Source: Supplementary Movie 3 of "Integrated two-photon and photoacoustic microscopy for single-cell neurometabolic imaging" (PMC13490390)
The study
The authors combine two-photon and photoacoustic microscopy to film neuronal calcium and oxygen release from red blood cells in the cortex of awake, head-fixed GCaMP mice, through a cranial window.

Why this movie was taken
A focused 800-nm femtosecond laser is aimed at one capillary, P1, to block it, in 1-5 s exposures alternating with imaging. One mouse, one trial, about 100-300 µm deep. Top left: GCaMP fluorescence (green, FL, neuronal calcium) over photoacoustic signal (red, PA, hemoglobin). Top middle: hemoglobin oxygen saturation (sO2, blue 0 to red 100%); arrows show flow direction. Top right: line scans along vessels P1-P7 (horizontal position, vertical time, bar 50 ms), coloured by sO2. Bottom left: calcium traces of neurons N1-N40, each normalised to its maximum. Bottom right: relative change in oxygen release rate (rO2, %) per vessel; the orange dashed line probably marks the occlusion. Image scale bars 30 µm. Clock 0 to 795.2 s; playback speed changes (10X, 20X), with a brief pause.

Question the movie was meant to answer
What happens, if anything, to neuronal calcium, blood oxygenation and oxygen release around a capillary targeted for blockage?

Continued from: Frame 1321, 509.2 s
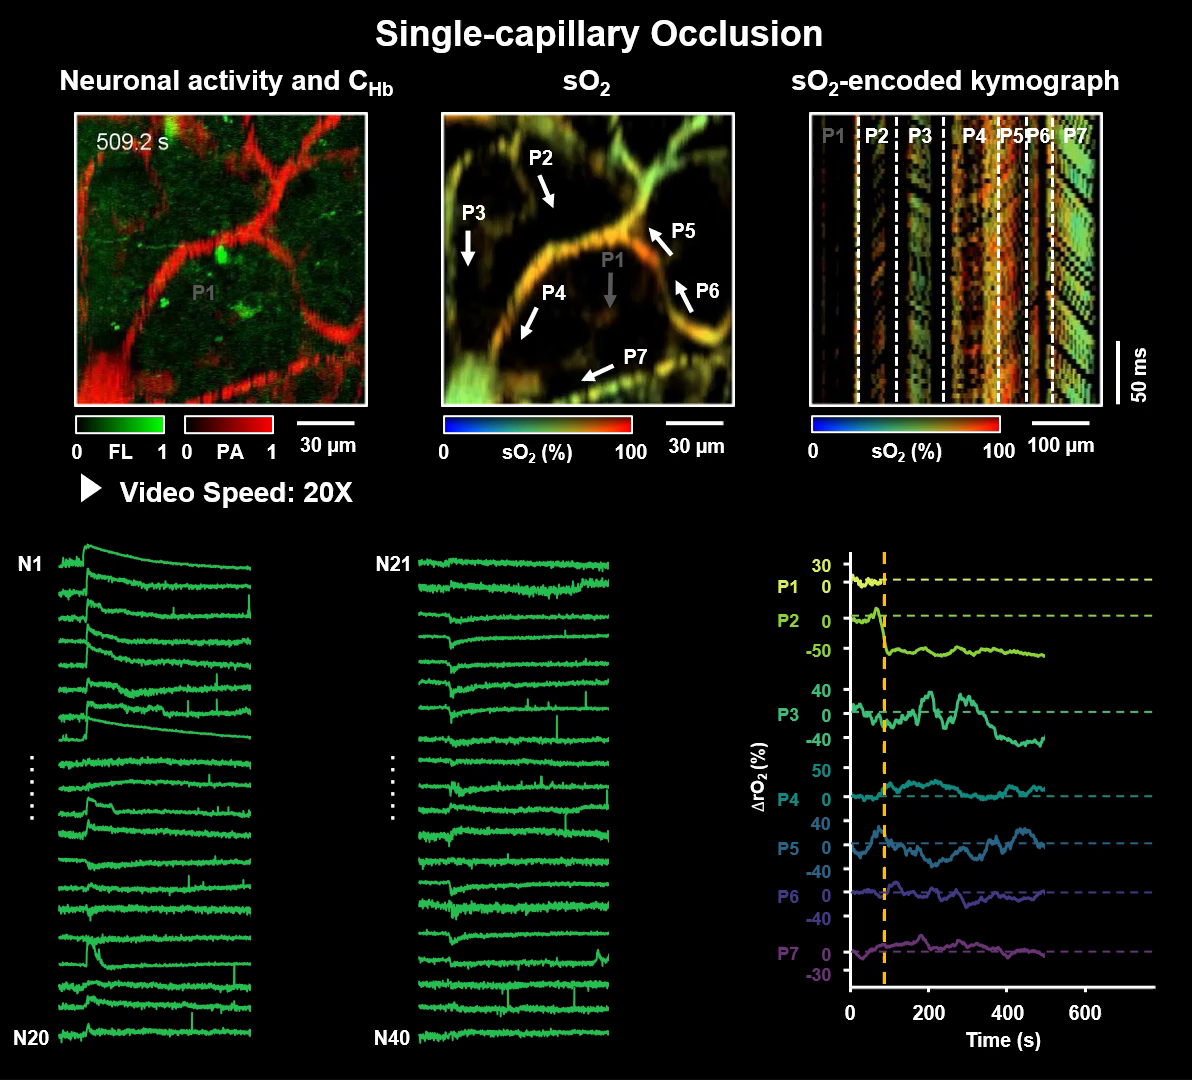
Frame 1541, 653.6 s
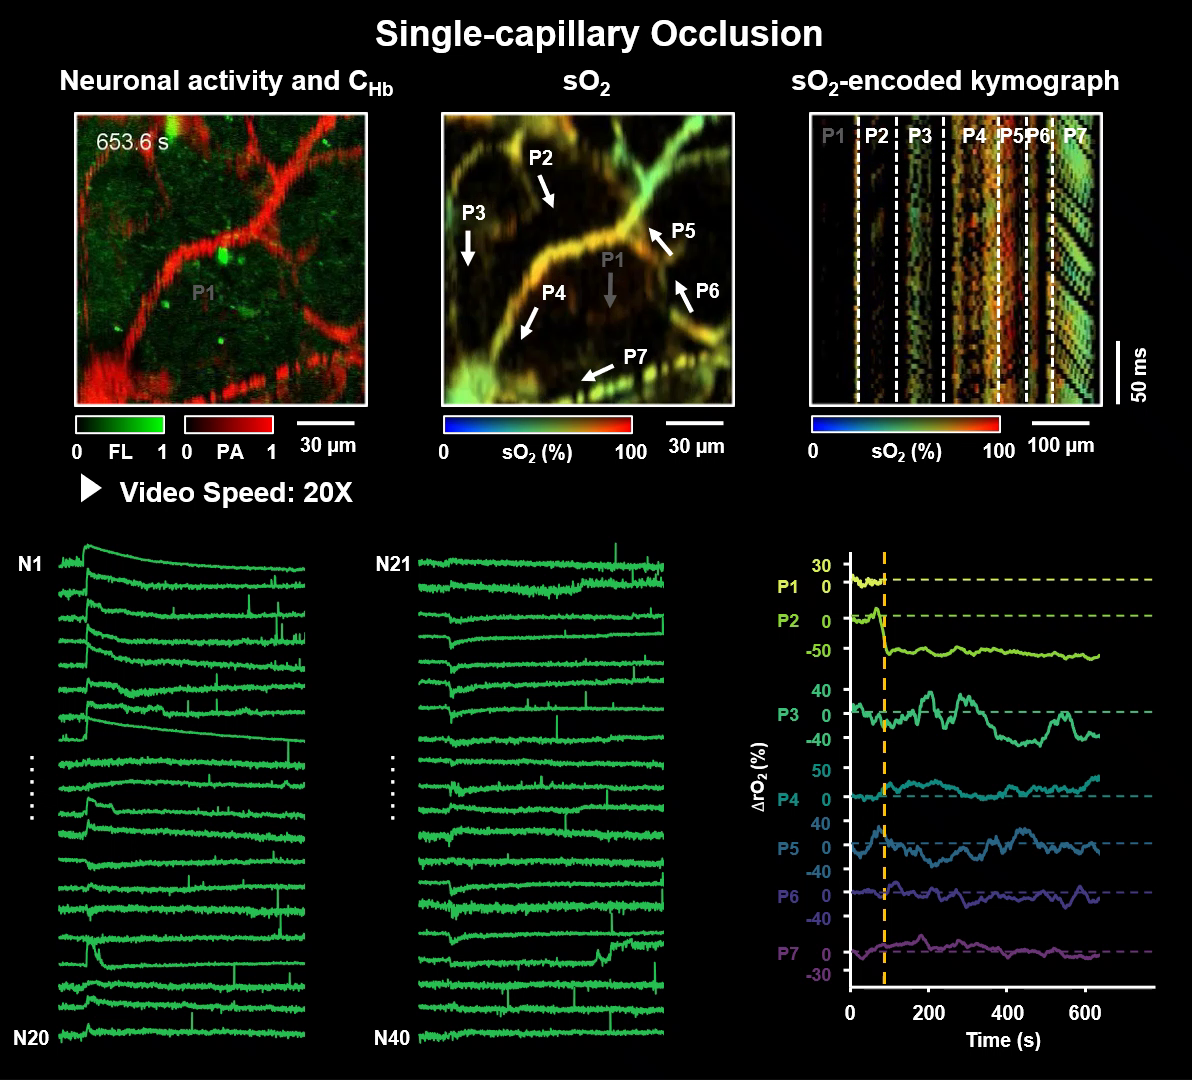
P3's low release proves temporary, correcting the last note's suggestion that it had joined P2's deficit: P3 recovers to about baseline near 550 s, then falls again to around -40%. Red cells reach it throughout, so unsteady flow is more likely than progressive closure. Only P2 stays depressed, near -65% with sparse streaks, while P1 remains blocked. P4 climbs to about +30%, above its early gain, consistent with renewed diverted flow or greater local oxygen demand. P6 dips, briefly rises above baseline near 590 s, then falls. The thin link between P5 and P6 appears and disappears from image to image, as it did before the laser, probably because red cells pass through it intermittently.

The two injured neurons beside P1 fade to roughly half their brightness before the laser, and the largest traces lie at or below their starting levels. Surrounding tissue keeps its brightness, so this goes beyond calcium clearance and may mean lost sensor, cell damage or a small local displacement. The compact body at P1's origin stays intense. The body at the field edge beyond P2 remains bright and probably gives the N21-N40 trace that stepped up near 510 s, possibly sustained calcium entry far from the target. Several N1-N20 traces spike between about 575 and 595 s, but at staggered moments, and a cell between the injured neurons flashes at 606 s, which favours separate activity over one movement of the tissue.

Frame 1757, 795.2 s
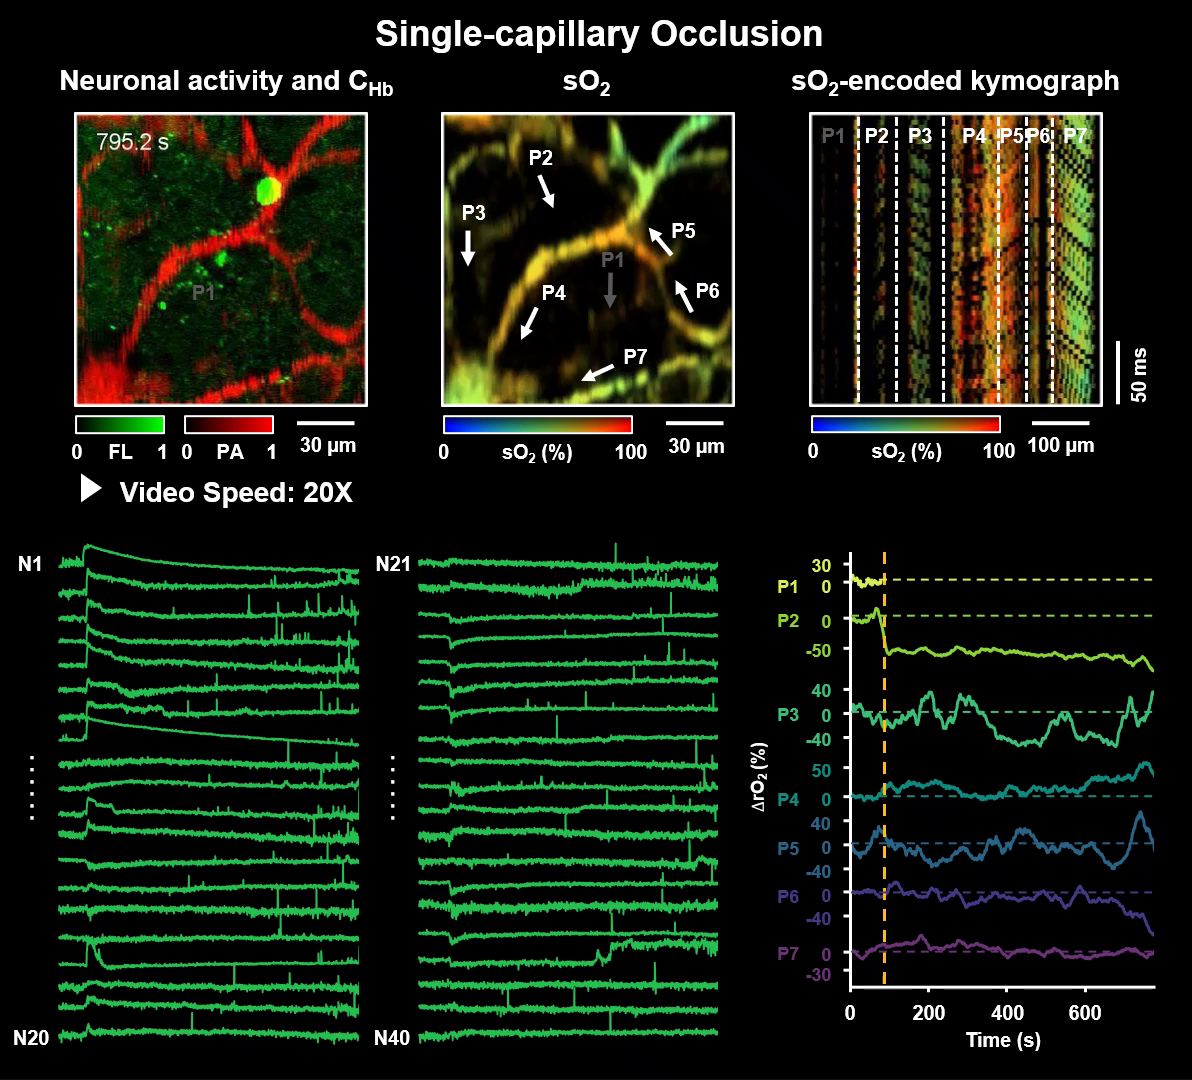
By the end, P1 still has no sustained flow: faint flecks appear in its line scan, but without steady red-cell streaks. Its neighbours diverge further. P4 peaks near +60% around 755 s and eases to about +40%, while P5 swings from about -35% to +50% and back near baseline. P3 recovers from about -50% to +30%, confirming that its low release was temporary. P6 falls to about -70% while still carrying red cells, and P2 sinks to about -85%, so P2 no longer stands alone. Redistributed flow or changing local demand could contribute, but movement grows slightly and could distort these late estimates.

Individual cells now flash far more often. A cell with branching processes near P2 lights up at 663 s, others beside or over the trunk at 674 and 764 s, and several between the injured neurons, each for only a sample or two and at its own time. This is mostly separate cell activity, perhaps rising excitability around the injury, rather than a shared calcium surge or motion alone. The neuron beside the trunk beyond the branch point, bright in the 83-s burst and then quiet, glows faintly at 685 s, lights as a ring at 692 s and again near 771 and 793 s, then fills completely at 794-795 s. The movie ends before it shows whether that rise lasts. The neurons next to P1 have almost faded out. Overall, occlusion accompanies uneven changes in oxygen release, while direct laser injury best explains the early calcium burst.

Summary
Capillary red cells unload oxygen that supports nearby neurons, and branches share supply. Before targeting, P1 carried red cells and oxygen release varied by about 20-30% in some vessels. Six laser exposures began at 45.2 s. By 71 s, a neuron at P1's origin filled with calcium signal; P1 lost flow during the last exposure, between 80.0 and 83.2 s, and the lower end of P2 emptied with it. At 83.2 s, calcium was high in nearby cell bodies and processes, and many N21-N40 traces dropped 4-10 s later. Half of the bright process area was gone by 100 s; the two cell bodies beside P1 declined over hundreds of seconds and ended dimmer than before the laser, while brief flashes in single cells became frequent after about 660 s. P1 regained no sustained flow. P2's oxygen release fell to about -55%, then -85%; P4 rose about 25%, returned to baseline by 300 s, and later peaked near +60%. P3 and P5 fluctuated widely, P6 ended near -70%, and P7 stayed nearest baseline.

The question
Partly answered. The images at 80.0 and 83.2 s show P1 losing flow and a local calcium burst, and the line scans show no sustained recovery through 795.2 s. Oxygen release then changes vessel by vessel: P2's lasting drop and P4's early rise are clearest by 218.4 s, with no uniform compensation. Saturation in the remaining vessels changes little. One neuron brightened before flow stopped and the burst declined without P1's flow, so laser injury explains it better than oxygen loss. Elsewhere even brief capillary stalls quickly lower oxygen inside the vessel (PMC12340613), so some oxygen loss around P1 is likely. The study's neuron-stimulation movie supports the injury reading: an exposure aimed at a cell body also lights neighbouring cells, and oxygen release there drifts widely too. That is another field and dose, so injury and occlusion cannot be fully separated here. One trial, baseline swings and possible drift make late changes uncertain.

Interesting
First, the neuron over the trunk is bright at 83.2 s, dim by 125 s, flares at 692 s and fills again at 794-795 s. This could be delayed failure of calcium control or simply stronger firing; high confidence in the shared position, low in the cause. The cells beside P1 instead fade below their starting brightness, perhaps from damage. In injured brain slices, calcium-loaded neurons whose nuclei fill with sensor accompany cell death (PMC11232372). Depth stacks, longer imaging and a cell-death dye would test this.

Second, many N21-N40 traces drop together 4-10 s after P1 stops, then recover over minutes. These neurons may be transiently suppressed, by inhibition or reduced supply; low confidence, because motion or background subtraction could do this. A calcium-insensitive reference protein, electrical recording and off-vessel laser exposures would separate these.

Third, P2, which flows toward the target region, loses hemoglobin near the trunk in the same image as P1. It may share a path with P1, constrict or be injured itself; in other mice, laser-ruptured capillaries bled and vessels constricted within 10 min (PMC11406265). High confidence that its supply fell, low in why. A plasma dye, labelled pericytes and diameter measurements would help.

